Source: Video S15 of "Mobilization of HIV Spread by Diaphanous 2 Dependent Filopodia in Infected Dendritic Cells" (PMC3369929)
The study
The authors infect human monocyte-derived dendritic cells (DCs) with fluorescently tagged HIV, mix them with CD4 T cells from the same donor (about 3 T cells per DC), and film how the infected DCs interact with the T cells and what happens to the virus.

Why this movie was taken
Most movies in the study are short and fast; this one follows one contact for much longer. An infected DC was chosen that was already attached to a CD4 T cell, which the caption places at upper left. Green is HIV-iGFP: eGFP inserted within the viral Gag protein, so it marks Gag in the infected cell and virus particles. Grey is transmitted light (DIC), overlaid. T cells carry no label of their own. Single panel, live widefield imaging. Scale bar 10 µm. No clock is printed; the caption gives 1 frame per 2 min and 2 h in total, which does not fit the file's 121 frames, so the timing is uncertain.

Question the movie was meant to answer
How do the contact between the infected DC and neighbouring T cells, and the position of the green viral signal, change over hours?

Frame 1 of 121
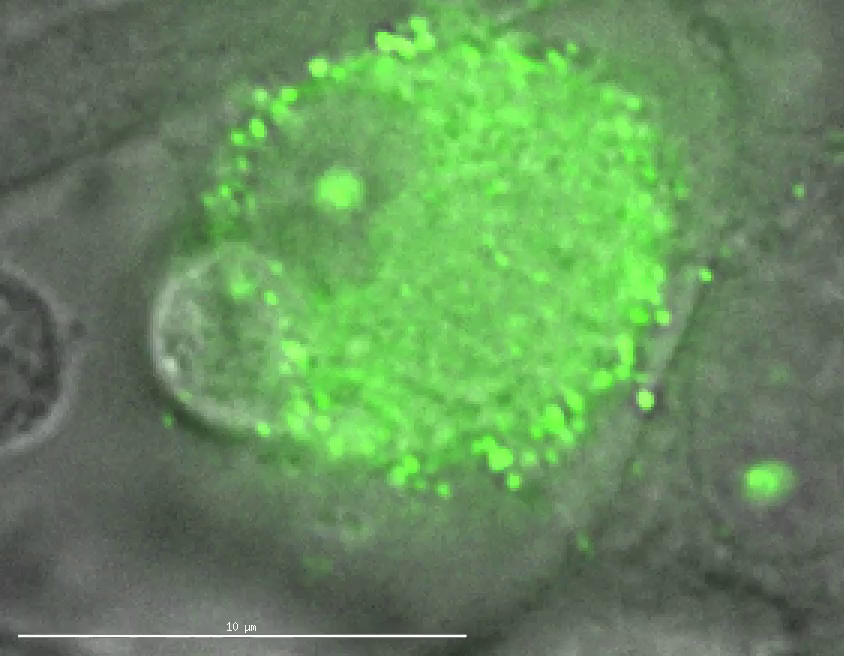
An HIV-infected dendritic cell is making large amounts of viral Gag while touching unlabelled neighbours. Gag is made in the cytosol, moves to membranes and multimerises there into budding particles. In mature DCs, other work shows captured particles also collecting in surface-connected pockets, which move toward a T cell on contact although most of the virus stays in the DC [PMC2515344]. When a DC binds a CD4 T cell, in the antigen-scanning contact it normally uses to find matching T cells, Gag and virus can gather at the junction, forming a virological synapse that passes infection on. The movie asks whether this contact lasts and whether Gag shifts toward it over hours.

The round, granular body about 4 µm across pressed against the DC is probably the attached T cell: it is the only such body in contact, and only a little smaller than the roughly 5 µm T cell in the study's uninfected co-culture. Gag-iGFP fills the roughly 10 µm DC body, and dense puncta stud most of its margin, including sides away from the T cell. These are probably assembly sites or retained particles, so Gag is not yet polarised to one contact. A Gag-poor oval beside the contact is probably the nucleus. The bright body just under 1 µm wide within it could be a virus-filled compartment above or below the nucleus. A neighbour on the DC's far side holds a similar bright body, of unknown origin.

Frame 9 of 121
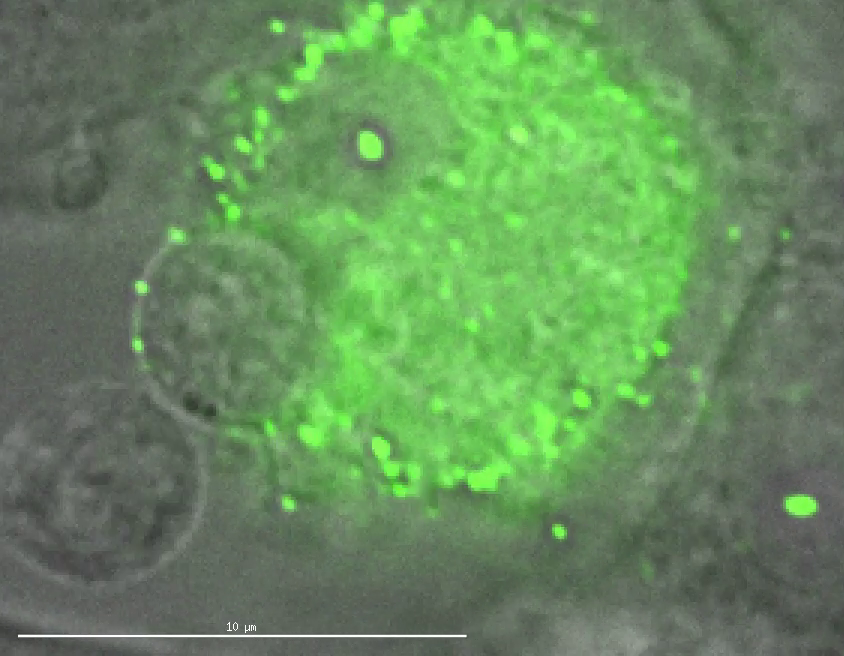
The dendritic cell keeps hold of its T cell, and Gag-bearing material now reaches around it. The attached cell has a granular, Gag-poor interior and briefly elongates along the DC before rounding up again, as expected of a crawling T cell. A free, unlabelled cell of similar size and texture comes up beside it, draws back and returns, and is probably another T cell.

Gag puncta appear on the attached cell's outer rim, first one, then several, ending as three discrete spots far from the broad contact face. Thin DC protrusions or a membrane sheet may be carrying virus around it; particles already transferred to its surface could look the same. Puncta standing off the DC's margin elsewhere also suggest fine protrusions, though the membrane itself is unresolved. The contact face, initially lined with puncta, shows fewer in this focal plane, so there is no clear build-up of Gag at one stable synapse.

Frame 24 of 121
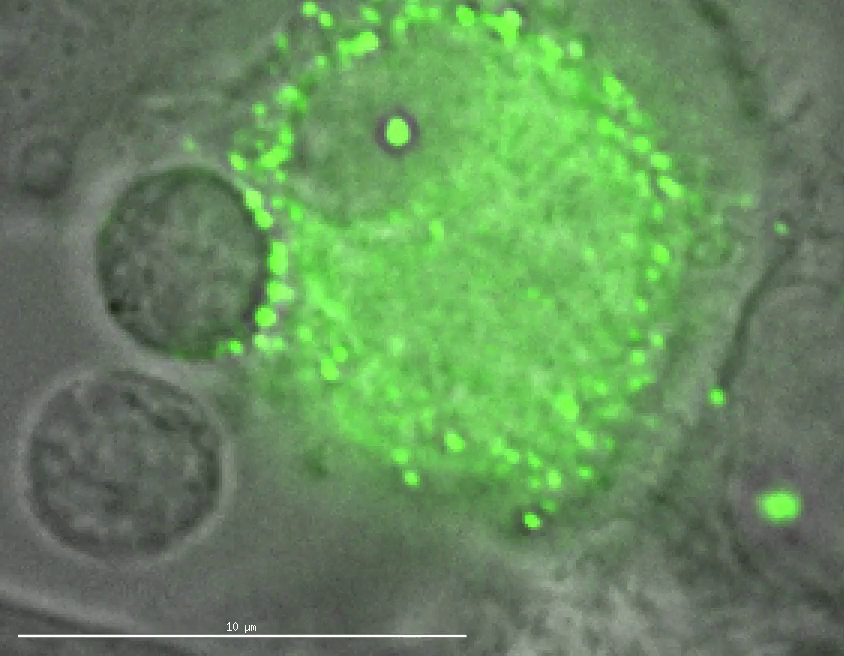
The infected DC now presents a row of Gag-rich structures to the attached cell, the first arrangement here resembling a virological synapse. Early in the interval, puncta flank the contact while its face is nearly bare. A Gag streak then spreads over the attached cell's upper shoulder, and by frame 17 puncta line most of the face. The row persists to frame 24, although the streak breaks into separate spots.

Meanwhile the attached cell shifts outward, leaving a narrower contact, and the spots on its far rim fade. Retracting DC protrusions could explain both changes and draw virus back to the junction, but fresh assembly or movement of surface pockets is also possible. The attached cell's rim contrast also changes, so refocusing may have helped reveal the row.

Gag is not exclusively polarised: puncta also line the DC's opposite margin, and none is clearly inside the attached cell. The Gag-poor region now lies clear of that cell, strengthening its identification as the nucleus.

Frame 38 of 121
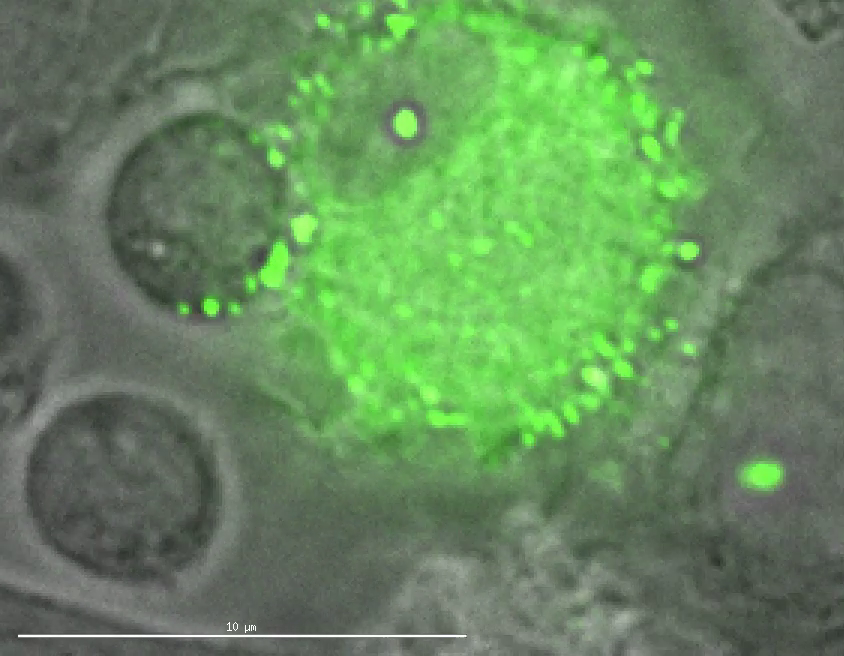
The contact holds, but Gag within it keeps rearranging, so the row I likened to a virological synapse was a passing arrangement. By frame 29 the attached cell has stretched along the DC, and most of the junction carries only a thin Gag band. Dense Gag gathers at its lower edge, lengthens into a streak along the lower face by frame 33, then breaks into patches as the cell rounds up by frame 36.

Crawling by the attached cell probably reshapes the DC membrane, gathering and separating particles already in its folds or surface-connected pockets. New assembly could contribute, but that alone would not explain the streak's breakup.

Gag spots also come and go on the outer rim, and three remain along the lower rim at frame 38, consistent with DC membrane wrapping the cell, though transferred particles remain possible. Puncta still stud the DC's opposite margin, and no Gag is clearly inside the attached cell.

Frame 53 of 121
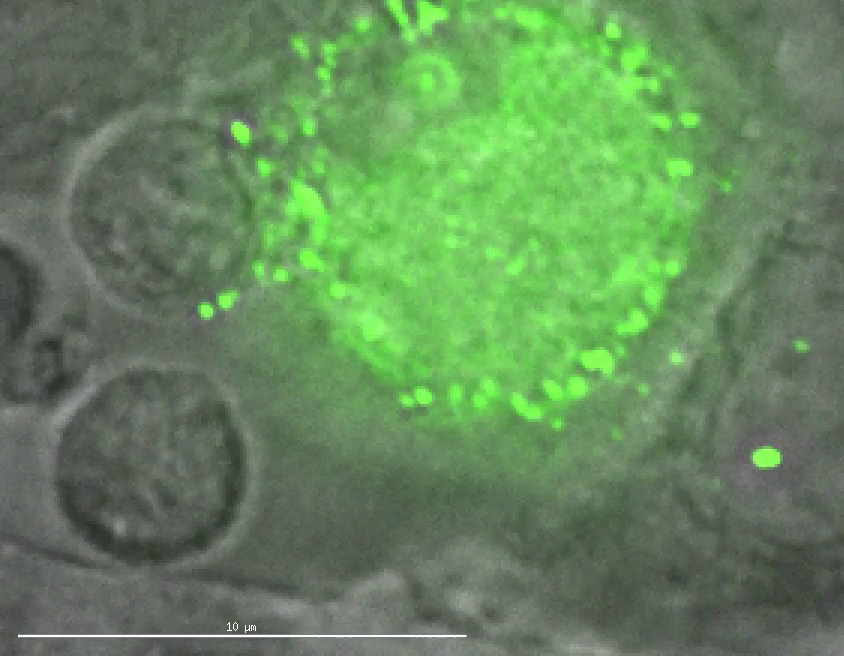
The infected DC keeps its partner, but close apposition gives way to a looser, Gag-studded bridge. From about frame 43 the attached cell sits farther from the Gag-filled cell body, leaving a zone that reaches roughly 1–1.5 µm by frame 53. Puncta and a dense patch span that zone, so DC folds or protrusions probably tether the cell while carrying virus. The patch stays on the DC side, which argues against wholesale transfer.

A Gag spot appears on the attached cell's upper rim by frame 41, and spots then occupy positions progressively nearer the junction. If these are the same material, a retracting protrusion or surface flow could be drawing it back. The lower-rim spots vanish, but by frame 53 a new row runs outward from the DC beneath the cell, fitting renewed extension of a thin protrusion.

The bright body over the nucleus blurs into a ring while the neighbour's stays sharp, suggesting that it moved in depth rather than released its Gag. The free cell holds a few faint Gag spots among small projections on its DC-facing rim at frame 42, gone by frame 43. Drifting particles or a passing DC protrusion could explain them; nothing shows uptake.

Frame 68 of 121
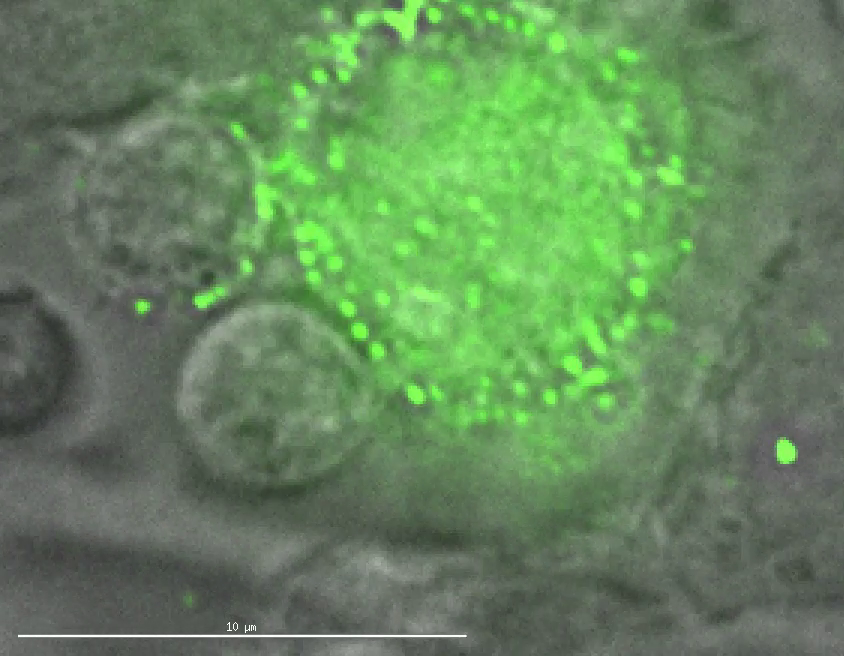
The infected DC keeps its tethered partner and gains a second neighbour, while Gag again settles against the first cell. Puncta line that cell's near face by frame 61, and by frame 68 a dense patch sits on this face, across the gap from the DC body. Extended DC folds could bring virus there; transferred particles would look similar, and no Gag is clearly inside the cell. In transmitted light, a thin edge now spans from the DC over the attached cell, strengthening the case for a membrane sheet. Gag spots extend along the lower rim, withdraw or fade, then reappear, as expected of a repeatedly probing protrusion.

The free cell stays close for most of the interval and steps about 2 µm aside for a single frame, 63. It then moves in past the attached cell and by frame 68 lies against, or overlaps, the DC margin next to it. Gag puncta already lined that margin at frame 65, so this contact did not recruit them.

The ringed body fades as puncta appear over the DC interior, probably because the focal level changed.

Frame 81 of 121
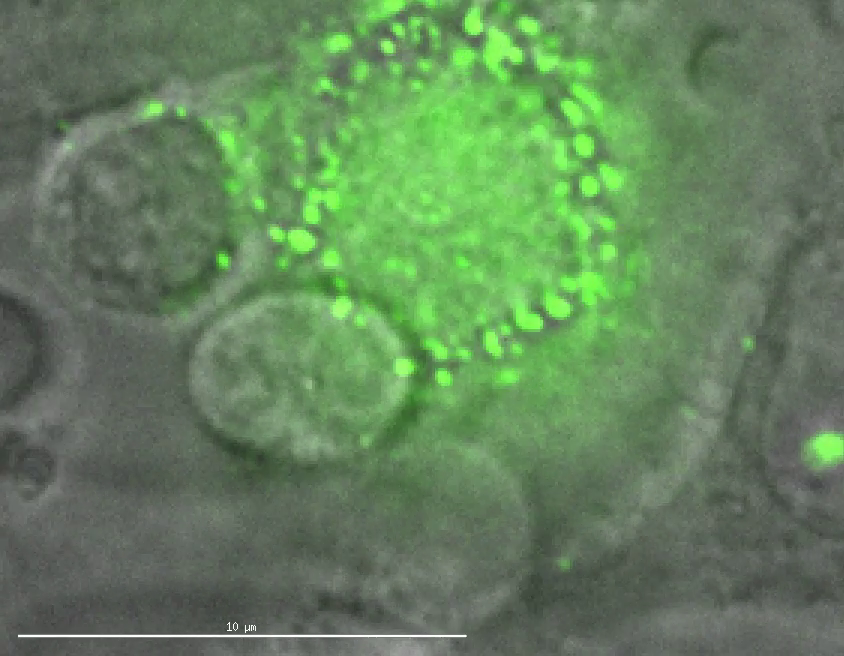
The infected DC now holds both neighbours, and Gag lines the new junction for a while. Along the second cell, which flattens against the DC into an oval, Gag forms a dense streak at frame 70. A row of about four or five spots follows until frame 76, and afterwards one to three bright spots remain. From about frame 74 some overlap the cell's DC-facing rim. The row probably includes puncta that already studded this stretch of DC margin. Transferred particles and virus on overlying DC folds look alike, because widefield depth cannot separate them.

Around the first cell the membrane sheet is clearer: a thin edge runs from the DC over its upper side and down its outer face. Gag spots reach the upper rim from about frame 71 while the lower-rim row dwindles, so the sheet probably keeps remodelling and carrying virus with it.

The strongly Gag-filled body narrows from about 10 to 8.5 µm, its puncta crowd into a thicker ring, and a broad, faintly Gag-positive margin lies beyond it. The DC may be contracting centrally while staying spread, though a focal shift could contribute. A faint round outline below the second cell at frame 81 may be a DC bleb or another cell.

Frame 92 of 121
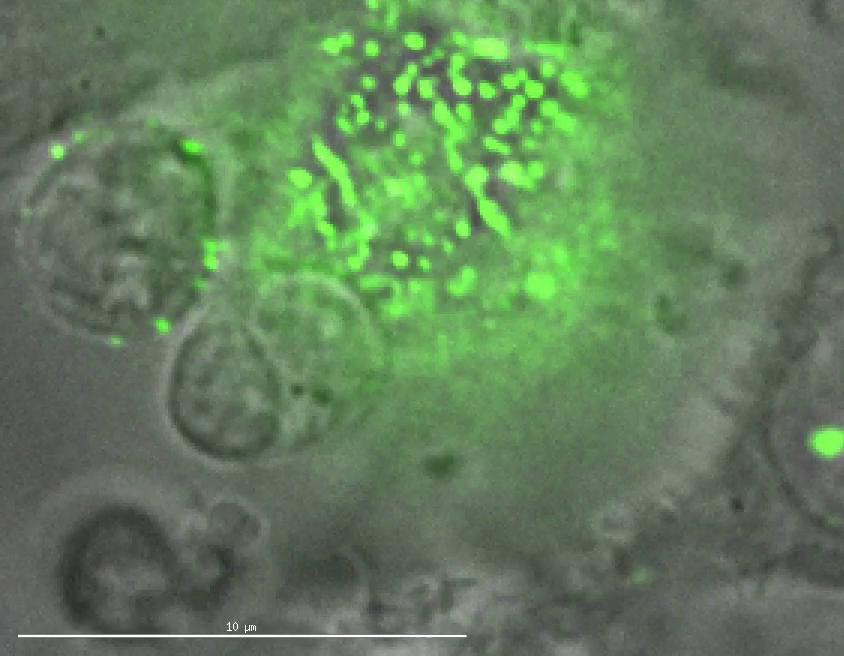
The infected DC keeps both partners while its Gag-rich surface becomes deeply folded. The ring of puncta closes inward, and from frame 87 some puncta lengthen into rods, until rods and spots cover much of the interior at frame 92. Virus lining membrane folds or surface-connected pockets could give this pattern as the body contracts. A focal plane rising through a domed surface would also shrink the ring, so contraction remains unproven.

Around the first cell, a Gag spot on the upper rim appears progressively farther from the DC, while lower-rim spots return. The wrapping sheet or surface flow could be carrying virus outward, whether or not some has been transferred.

The second cell loses the bright Gag spots on its DC-facing rim between about frames 87 and 90, so Gag did not settle at that junction. The cell develops an internal boundary by frame 85, and by frame 92 a pear-shaped lobe lies outside a rounder outline overlapping the DC. The cell may be squeezing against or under the DC, or be polarised around its nucleus; a DC membrane cup or a second, overlapping cell is also possible. The overlapping Gag haze therefore does not show transfer.

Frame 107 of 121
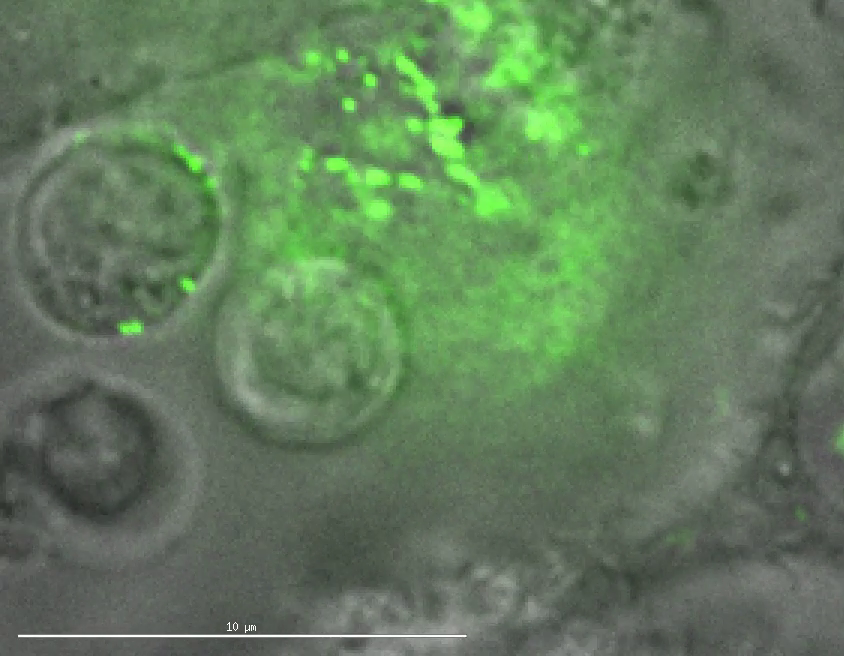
The infected DC keeps both partners while they round up, and a faint Gag spot appears for the first time within the first cell's outline. At frames 104–106 it lies about 1 µm inside the lower rim, among the cell's granular organelles. It could be virus taken up by the T cell, or a particle on its upper or lower surface or on overlying DC membrane; a widefield view cannot tell.

Around frame 99 the second cell's outer lobe begins to be taken back in, leaving one round outline about 4 µm wide by frame 105, a little smaller than the first cell. This favours one T cell relaxing over two overlapping cells.

Gag puncta line much of the first cell's DC-facing and upper rim at frame 105, then are reduced to a streak at its upper shoulder and lower-rim spots. The DC sheet is probably still shifting virus around a persistent contact. No row lines the second cell now, so attachment alone does not hold Gag.

Over the DC, many rods and spots give way to a few, some joined in a chain as folds or pockets would be. The puncta zone shrinks, yet diffuse Gag remains broad, which favours a focal change over contraction. Lasting release or loss of virus is not shown.

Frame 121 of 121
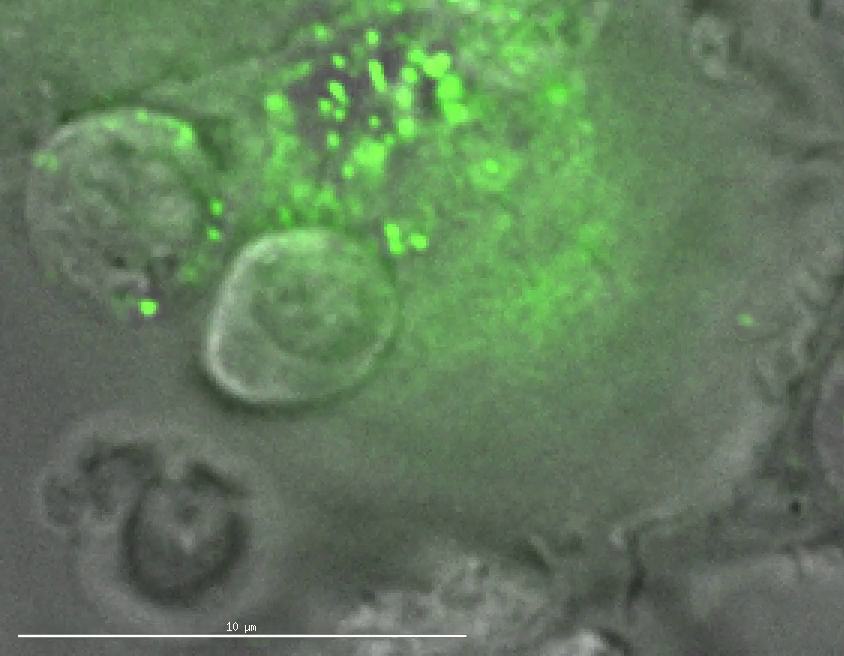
The infected DC still holds both partners at the end, and its virus keeps rearranging without settling at either junction. A faint Gag spot stays within the first cell's outline, about 1 µm or more inside its lower rim, in most frames from 109 to 120. Its steady place among the moving granules fits a particle carried with the cell, inside it or on its surface, and makes this the best candidate here for transfer. It does not show entry or infection, and virus on an overlying DC sheet could look the same.

Gag spots line that cell's DC-facing rim through frame 118, then thin to a shoulder patch and a few spots as the cell loses its round outline and tapers by frame 121. The bright spot at the tapered lower tip was already on the lower rim throughout the interval, so it was not newly swept there.

The second cell pushes a smooth lobe away from the DC by frame 121, leaving a rounder body, probably its nucleus, on the DC side. The similar outline at frame 92 may therefore have been a nucleus in a polarised cell. A few Gag puncta gather beside its shoulder by frame 119 but remain over the DC.

Branched Gag chains over the DC break into separate spots, as remodelled folds or pockets would. The contacts thus outlast any particular Gag arrangement, and infection of either cell is not shown.

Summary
HIV-infected dendritic cells make Gag in the cytosol and assemble it into particles at membranes. Mature DCs can also hold captured virus in surface-connected pockets that turn toward a T cell, with most virus staying in the DC [PMC2515344]. Timing is uncertain: 121 frames span about 2 h or 4 h, so I use frame numbers.

The DC held its first partner, probably a T cell, throughout. Gag puncta initially studded most of the DC margin (frame 1), lined the junction by frame 24, then broke up and re-formed from frame 29. The contact loosened into a Gag-studded bridge around frames 43–53, and Gag lay against the partner's near face again by frames 61–68. A second neighbour attached by about frame 68 and stayed. From frame 87 the DC surface showed Gag rods and chains, which largely gave way to spots by frame 121. Crawling partners and moving DC membrane probably rearrange existing virus, although assembly may contribute and changing focus affects which puncta are seen.

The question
Partly answered. The first contact lasts from frame 1 to 121 and the second from about frame 68, but both change shape and closeness. Gag gathers at the first junction repeatedly (frames 17–24, 27–40, 61–68, 97–118) without one arrangement lasting, and remains on other DC surfaces (frames 24, 68). The second junction carries a streak and row of Gag (frames 70–76), then a few bright spots that are gone by frame 90, so attachment alone does not hold Gag in place.

The movie does not settle transfer or infection. The partners' identity and membranes are unlabelled and widefield depth is ambiguous. Total Gag signal in view falls by about 37%, gradually from the start and faster around frames 76–92, while the strongly Gag-filled area shrinks from about 76 to 19 µm². Bleaching, refocusing and drift of the DC partly out of view could all contribute, so loss of virus is not shown.

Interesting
1. A faint Gag spot appears within the first partner's outline, about 1 µm inside its lower rim, at frames 104–106 and in most frames from 109 to 120; none was found in this central region from frame 10 to 103. It may be a transferred particle, inside the cell or on its surface: low to moderate confidence, because Gag spots also recur on the rim where a thin edge, probably a virus-bearing DC sheet, spans from the DC (frames 68–92). Differently coloured membrane labels on each cell, with confocal stacks, would separate these.

2. Gag rods and branched chains appear over the DC (frames 87–121). They probably mark virus lining folds or connected pockets: moderately sure of a membrane origin, unsure whether they newly form or come into focus. Infected macrophages have virus-filled tubes open to the surface [PMC2743285]. A membrane-impermeant dye would show surface access, and correlative electron microscopy the structure.

3. A bright body about 0.5–0.9 µm wide overlies the DC's probable nucleus (frames 1, 24), and the neighbour on its far side has one inside a round, nucleus-like outline without strong cytoplasmic Gag. It could be a nuclear Gag focus, as reported in other cell types [PMC7696413], a virus compartment above or below the nucleus, or autofluorescence: low confidence in any. DNA staining, optical sections, Gag antibody and uninfected cells would test this.

